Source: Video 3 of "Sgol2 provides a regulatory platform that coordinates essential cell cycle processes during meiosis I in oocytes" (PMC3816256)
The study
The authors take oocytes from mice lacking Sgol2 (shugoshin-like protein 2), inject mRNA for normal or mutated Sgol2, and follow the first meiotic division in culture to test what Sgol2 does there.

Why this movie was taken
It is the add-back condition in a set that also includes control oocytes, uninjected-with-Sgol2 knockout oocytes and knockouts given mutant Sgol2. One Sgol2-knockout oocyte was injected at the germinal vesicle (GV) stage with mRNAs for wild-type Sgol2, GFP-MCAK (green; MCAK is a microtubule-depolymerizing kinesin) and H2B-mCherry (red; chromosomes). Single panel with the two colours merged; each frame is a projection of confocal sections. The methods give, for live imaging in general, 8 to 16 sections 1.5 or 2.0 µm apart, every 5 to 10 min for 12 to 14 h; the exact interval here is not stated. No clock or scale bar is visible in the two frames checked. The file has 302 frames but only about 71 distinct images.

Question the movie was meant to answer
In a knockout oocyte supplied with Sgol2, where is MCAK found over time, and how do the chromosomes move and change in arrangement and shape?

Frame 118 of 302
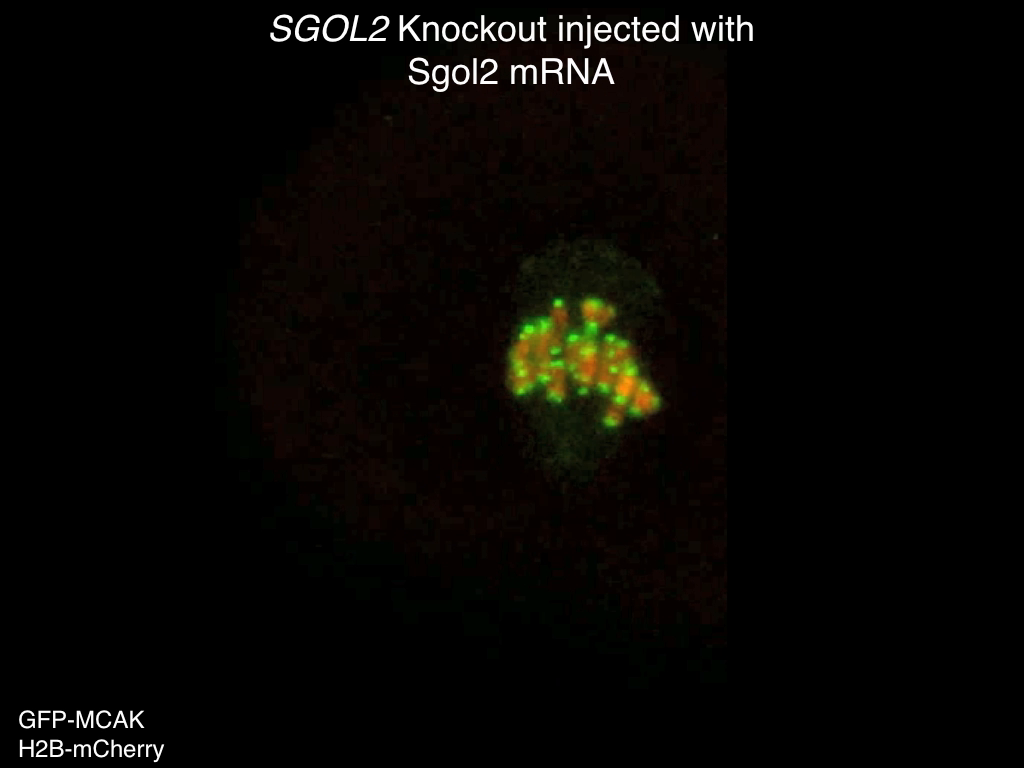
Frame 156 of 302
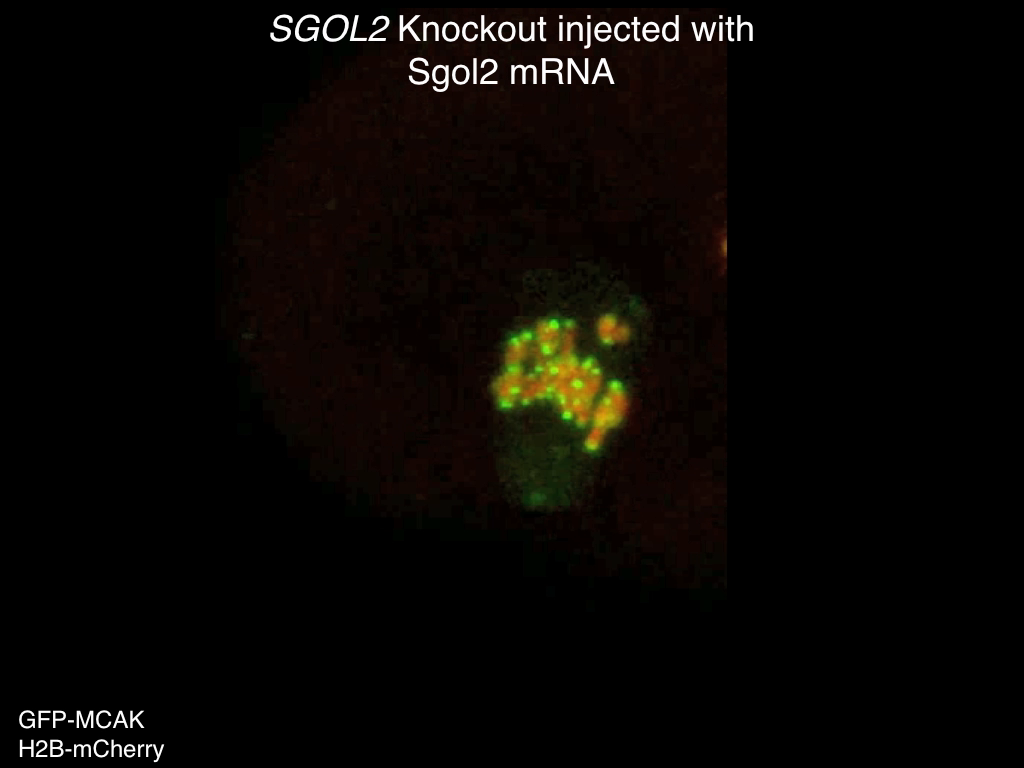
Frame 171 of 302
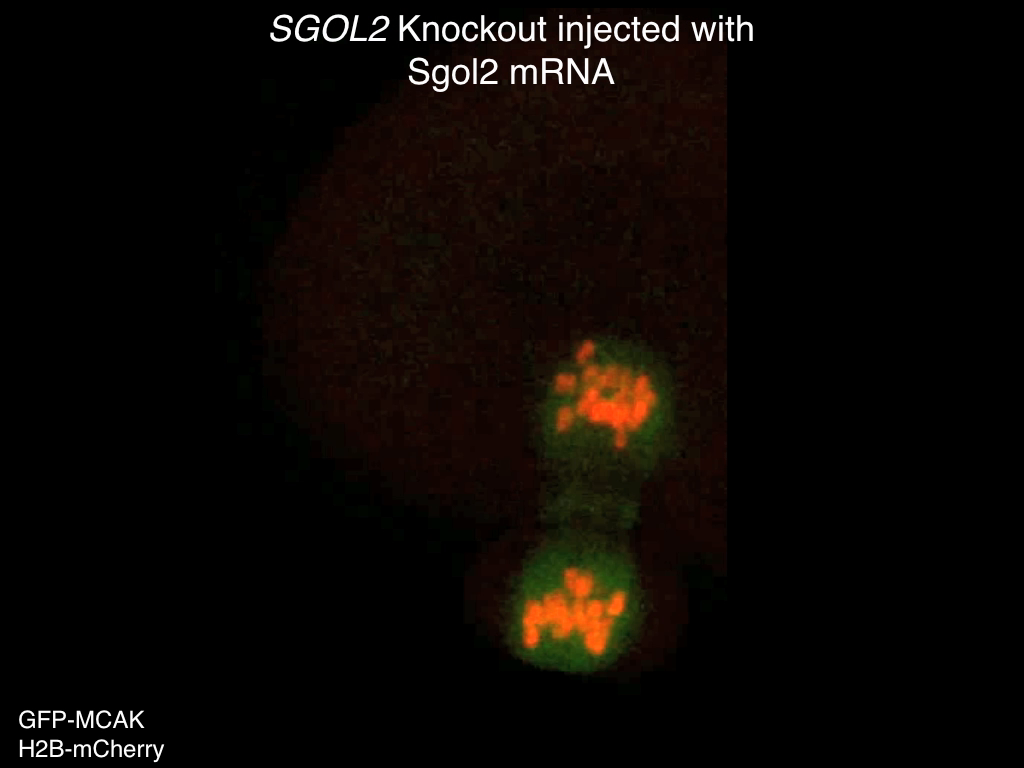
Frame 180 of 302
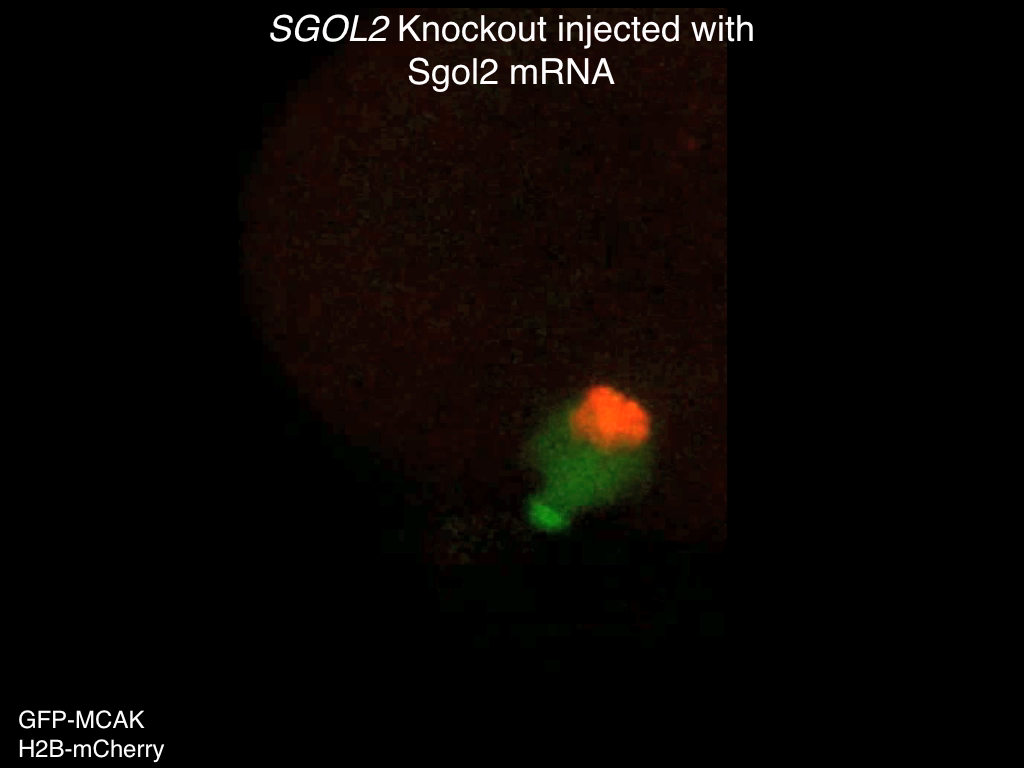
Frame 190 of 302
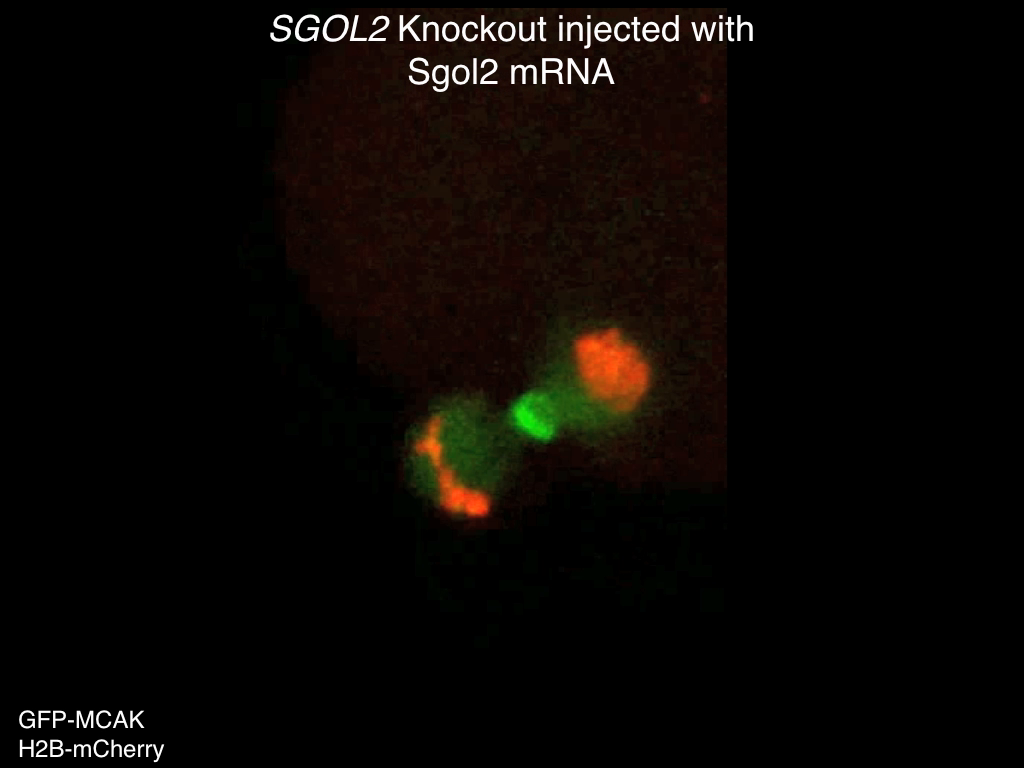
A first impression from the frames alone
GFP-MCAK becomes enriched in the cortex-facing half-spindle just before anaphase. Seen: around frames 79-92 the MCAK haze is roughly similar on both sides of the plate. By 150-156 the leading half is larger and has a bright patch at its pole. By 166 it is a rounded, clearly brighter domain, while the trailing half stays faint. At 171 the polar body side is still at least as bright as the oocyte side. Known (from memory): the mouse meiosis I spindle gains cortex-dependent asymmetry, with more tyrosinated tubulin on the cortical side, and MCAK prefers tyrosinated microtubules in other assays. Inference: MCAK may read or reinforce cortical polarity, which could bias attachment turnover on the future polar body side. The notes treat this as pole binding and do not consider a cortical cue. Tilt bringing the leading half closer to the objective is the main rival.

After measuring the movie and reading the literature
MCAK haze shifts toward the cortex-facing half-spindle
In one mouse egg, as the first division spindle neared the cell edge, a microtubule-shortening motor became about twice as bright in the half facing the edge, perhaps simply because that half is already known to hold more microtubules.

The test that would decide the cause, MCAK against a tubulin or inert spindle marker in 3D, cannot be run on these merged projections. What follows is a description of one oocyte with an untested mechanism.

The mouse oocyte moves its first meiotic spindle to the cell edge, so one half-spindle comes to face the cortex. The first reader noticed GFP-MCAK, a microtubule depolymerase, gathering in that half. This is real in the pixels. In chromosome-free haze the cortex-side to trailing-side ratio was 0.72-0.94 at frames 76-114, passed one at 119, and reached 2.06 at 167; two other masks gave the same reversal. The spindle was therefore biased the other way early, and the change took about ten distinct images, so "just before anaphase" is only its peak.

Optics are the main danger. Polar-body chromosomes drop out of view at 175-180, so loss of z-range happens here. Yet chromosome brightness stayed at 1.02-1.22 cortex/trailing without trend, cytoplasm was equal, and the projected spindle did not shorten. Smooth depth loss fits poorly; clipping of one far pole remains possible.

The reversal is clear in 1 of 6 oocytes. A cortex-side excess with steady controls appears in 2 of the 5 others: knockout (1.25-1.58 late) and, modestly, in its last two images before separation, H150E (1.40-1.44). T521A/T600A reached 2.33, but its kinetochore and cytoplasm controls drifted too and it fell to 0.81 as the spindle turned. N54A was at the noise floor and ended at 0.83. The control, the condition that matters most, moved from about 0.8 to parity only. Generality is not shown.

The ratio rises as the plate nears the edge (Spearman -0.92), and equally with time (0.96), so a cortical cue is compatible but not demonstrated. The ordinary explanation is that haze reports microtubule amount: the cortex-facing half carries 1.27 times more tubulin, and more microtubule-organizing material, and the source paper places MCAK on both. The larger ratio here may be display scaling. The early opposite bias does not fit that study, in which the organizing-centre bias predicts the direction of migration.

The source paper does not compare half-spindles in the text or figures opened; Figure 6 skips these frames. Searches found no MCAK half-spindle measurement in oocytes. I judge this a new reporter of a known asymmetry, with the cause open.

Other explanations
(1) Tilt, optical depth or z-range clipping, about 30%. For: single projections of 8-16 sections; polar-body chromatin vanishes at 175-180 while the oocyte set stays, so range loss happens in this movie (a check and supplied frames); in T521A/T600A the kinetochore and cytoplasm controls move with the haze and the ratio reverses as the spindle turns; the main plate looks less edge-on from 108. Against: main-movie H2B shows no trend and cytoplasm is equal on both sides; by my estimate a smooth depth gradient explaining the haze should move H2B about 1.4x; the projected spindle does not shorten, the leading half going 104 to 140 px and the trailing half staying 103-131. Clipping of one far pole is not excluded. (2) A cortical cue (CDC42/Ran, tyrosinated tubulin) recruiting MCAK beyond microtubule amount, about 10%. For: coincidence with approach to the edge. Against: no tubulin marker or perturbation, time correlates equally, control not enriched. (3) Chromosomes covering the trailing half or display clipping making the whole effect, about 5%. Against: medians in chromosome-free pixels and axis profiles also reverse.

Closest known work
PMC6063951 (Nat Commun 2018, opened) is the nearest. Same: mouse oocyte meiosis I, cortex-facing half-spindle brighter (alpha-tubulin-GFP 1.27, n=10), with MTOC asymmetry. Left as new: the reporter (MCAK) and, in one oocyte, an early opposite bias, whereas that paper finds MTOC bias set before migration and predicting its direction. It cites an earlier study (its ref. 21) in which CDC42 was observed to establish spindle tubulin asymmetry; I tried what I recall as that paper (Akera 2017, PMC5906099) and it is not in the open collection, so its details are memory only. PMC3690527 (abstract opening only): polarized CDC42 activation, not spindle MCAK. No paper surfaced in the searches that measured MCAK by half-spindle in oocytes.

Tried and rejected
Kinetochore brightness as a depth control in the main movie: weak, because spots sit near the display ceiling. Area-based sums: confounded by misaligned bivalents covering the trailing half. Frame 171: H2B differs between sets. N54A: too dim to weigh. T521A/T600A: not counted as clean support, because its controls drift. One cross-movie measurement returned nothing and was rerun at half resolution. Frame interval could not be fixed, so times are in distinct images. No calls remained for Video 7 or an EB3 still measurement.

